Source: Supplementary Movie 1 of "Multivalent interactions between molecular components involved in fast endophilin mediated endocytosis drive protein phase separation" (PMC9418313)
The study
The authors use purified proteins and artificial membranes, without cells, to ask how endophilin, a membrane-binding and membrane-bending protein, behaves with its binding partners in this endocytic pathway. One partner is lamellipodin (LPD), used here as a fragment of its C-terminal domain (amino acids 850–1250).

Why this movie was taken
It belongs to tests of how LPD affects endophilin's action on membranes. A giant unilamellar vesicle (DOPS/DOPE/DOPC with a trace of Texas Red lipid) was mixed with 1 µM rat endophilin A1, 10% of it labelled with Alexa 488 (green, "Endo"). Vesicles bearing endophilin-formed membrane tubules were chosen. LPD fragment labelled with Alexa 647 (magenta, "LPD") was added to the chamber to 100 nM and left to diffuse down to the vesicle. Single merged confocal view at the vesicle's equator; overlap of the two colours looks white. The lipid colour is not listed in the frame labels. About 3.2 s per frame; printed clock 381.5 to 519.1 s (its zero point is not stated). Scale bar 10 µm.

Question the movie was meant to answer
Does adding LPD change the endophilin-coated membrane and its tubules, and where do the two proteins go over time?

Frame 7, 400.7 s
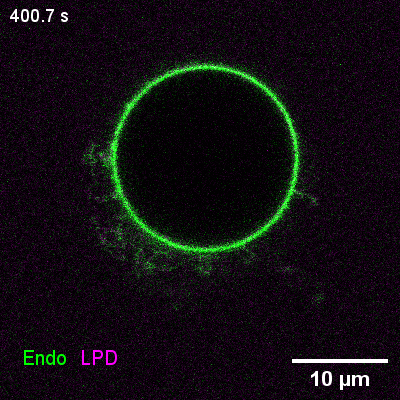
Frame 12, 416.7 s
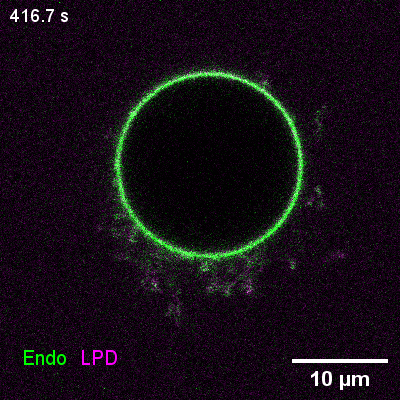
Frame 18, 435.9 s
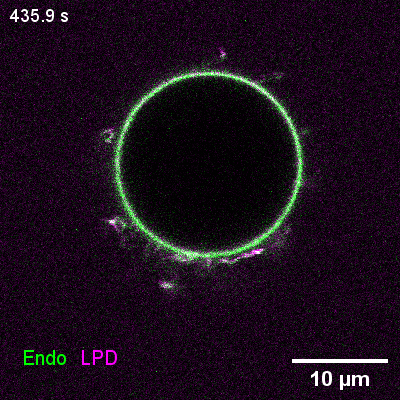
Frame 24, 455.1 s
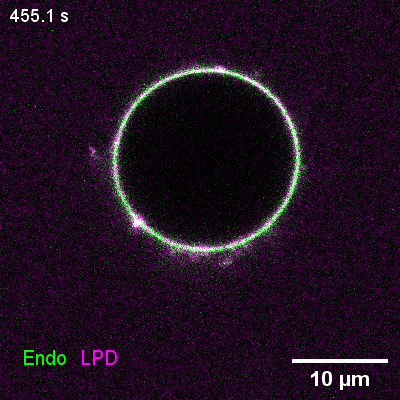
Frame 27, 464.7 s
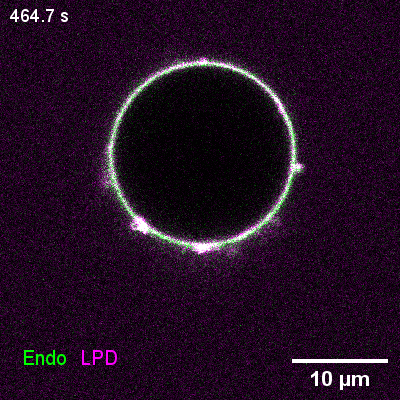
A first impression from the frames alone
Two well-separated tubule ends seem to land on the coat within the same 3 s interval. Seen: at 435.9 s an LPD-rich spot sits about 2 µm outside the top of the rim and a small hook sits just over 1 µm outside the left flank. At 439.1 s each is gone and a bright spot lies on the rim within about 5° of the same bearing, still present at 442.3 s. The notes record the top focus but not its likely precursor. Few tubules occupy these sectors, so confusion is less likely than beneath the vesicle. Inference: these may be the clearest single capture events, with an LPD-laden tubule snapping onto the coat in under about 3 s. Their coincidence with the lower fringe change suggests that the whole vesicle crosses a common LPD-dependent threshold. Movement through the focal plane could still mimic two landings.

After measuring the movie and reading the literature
One tubule tip seems to dock, perhaps two
On one artificial vesicle, one coated membrane tubule, and less surely a second, seems to collapse onto the surface as lamellipodin arrives; the paper already reports this contraction, and the two events are not shown to be linked.

Endophilin draws thin tubules from this vesicle, and lamellipodin (LPD) is expected to bridge endophilin-coated membranes. The first reader saw two tubule ends, away from the lower fringe, land on the coat between frames 18 and 19 and suggested a whole-vesicle threshold.

The tests that went against this come first. With noise fixed from the early frames, six new rim foci appear outside the fringe, in frames 19, 20, 25, 30, 35 and 38; none share a frame, and the left focus starts in frame 20. Only 2 of 6 have an outer precursor, against 0.41-0.54 expected by chance, and one of those is a clump already near the rim. Outer spots usually vanish without leaving a focus: 37 disappearances against 2 landings. Identity of spot and focus could not be tested, because there is one plane every 3.2 s and no lipid channel.

The top event nevertheless stands up as a description. A spot in both colours sits outside the rim in frames 17 and 18, then is replaced in frame 19 by a 9.6 SD rim focus at the same bearing that persists through frame 26. Its LPD is roughly conserved, though its endophilin is not. Vesicle position and radius are steady. I give about 65% to a real landing. The left event is weaker: 6° away, still outside the rim in frame 19, and most of its signal unrecovered; about 40%.

The common threshold is not supported. Rim LPD climbs smoothly, free tubules remain near 60° and 177° after frame 19, and sector losses are staggered. Movie 2 shows tubules giving way to foci by eye, but its sectors lose tubules up to 29 s apart, and its foci match precursors little better than chance. In favour of a shared trigger, Fig. 6c shows a fairly quick drop in exterior lipid, but at about 445-460 s, after the claimed event.

The paper already reports that LPD shortens tubules and leaves clusters, and attributes this to adhesion and tension. Fig. 6a prints what appear to be frames 17 and 19. Supplementary Fig. 14b shows clusters forming without tubules, so a rim focus alone is not evidence of capture. The nearest other work, nanotubes adhering at condensate interfaces, concerns a different system.

What remains is one plausible single-tubule example, on one vesicle, of a published contraction. Fast volumetric imaging with the lipid label over many vesicles would settle it.

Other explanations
1) Focal-plane mimicry: the outer tubule leaves the plane while another part or a separate cluster appears. Top about 20%, left about 45%. For: 37 disappearances without a focus against 2 landings, left signal lost. Against, top only: same bearing, lasting focus, LPD balance. Post-hoc chance of both bearings matching within 6° is about 0.011, but the left match is itself marginal.
2) One vesicle-wide threshold or tension jump, about 8%. For: tubules brighten in frames 17-18, exterior lower signal peaks in frame 17 then falls; Fig. 6c shows a fairly quick drop in exterior lipid at about 445-460 s; rim LPD is fairly even across sectors (84-113 in frame 19). Against: that drop follows frame 19 (439 s); endophilin sector steps fall after frames 9 (left), 17 (right), 22 (lower) and 27 (top right, tiny); free tubules persist near 60-65° to frame 25 and at 176-179° in frames 23-24. In Movie 2 sector losses come after frames 10, 16, 16 and 19, about 29 s apart, with rim LPD uneven at frame 15.
3) Endophilin-LPD clusters forming in the coat without a tubule: top about 15%, left about 15%. For: Supplementary Fig. 14b shows such clusters on a GUV without tubules (different lipid, His-tethered LPD, 200 nM endophilin), and 4 of 6 new foci have no precursor. Against: does not explain loss of the outer spot at the same bearing.

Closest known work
PMC9418313 (opened) is the nearest: same movie and same contraction, measured in bulk; left over is only the timing of single events, which gives no firm new result. PMC11214096 (opened, passages): nanotubes adhere to a condensate interface and shorten into double-membrane sheets; polymer phases, interior tubes, no endophilin or LPD. PMC4956757 (opened, passages): I-BAR nanotubes diffuse transiently into focus, supporting the focal-plane rival; no LPD, no capture. PMC7948419 (not opened, abstract opening only): endophilin recruitment by GPCR loops and curvature.

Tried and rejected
Drift, refocus and radius change as the cause: rejected. Systematic docking test over both movies: Movie 1 matched 2 of 6 (expected 0.41-0.54); Movie 2 matched 5 of 7 or 6 of 7 (expected 3.05 or 3.9); not a convincing excess. The first Movie 2 focus detector missed foci visible by eye and is not used; the a check detector also stopped finding new Movie 2 foci after frame 15, though growth is visible. Birthday estimate for any shared frame, using 5-6 landings in 9-14 frames, was 0.55-0.85, but landing numbers depend on the detector. Bearing coincidence (0.011) is post hoc. Five searches found no single-tubule capture paper.

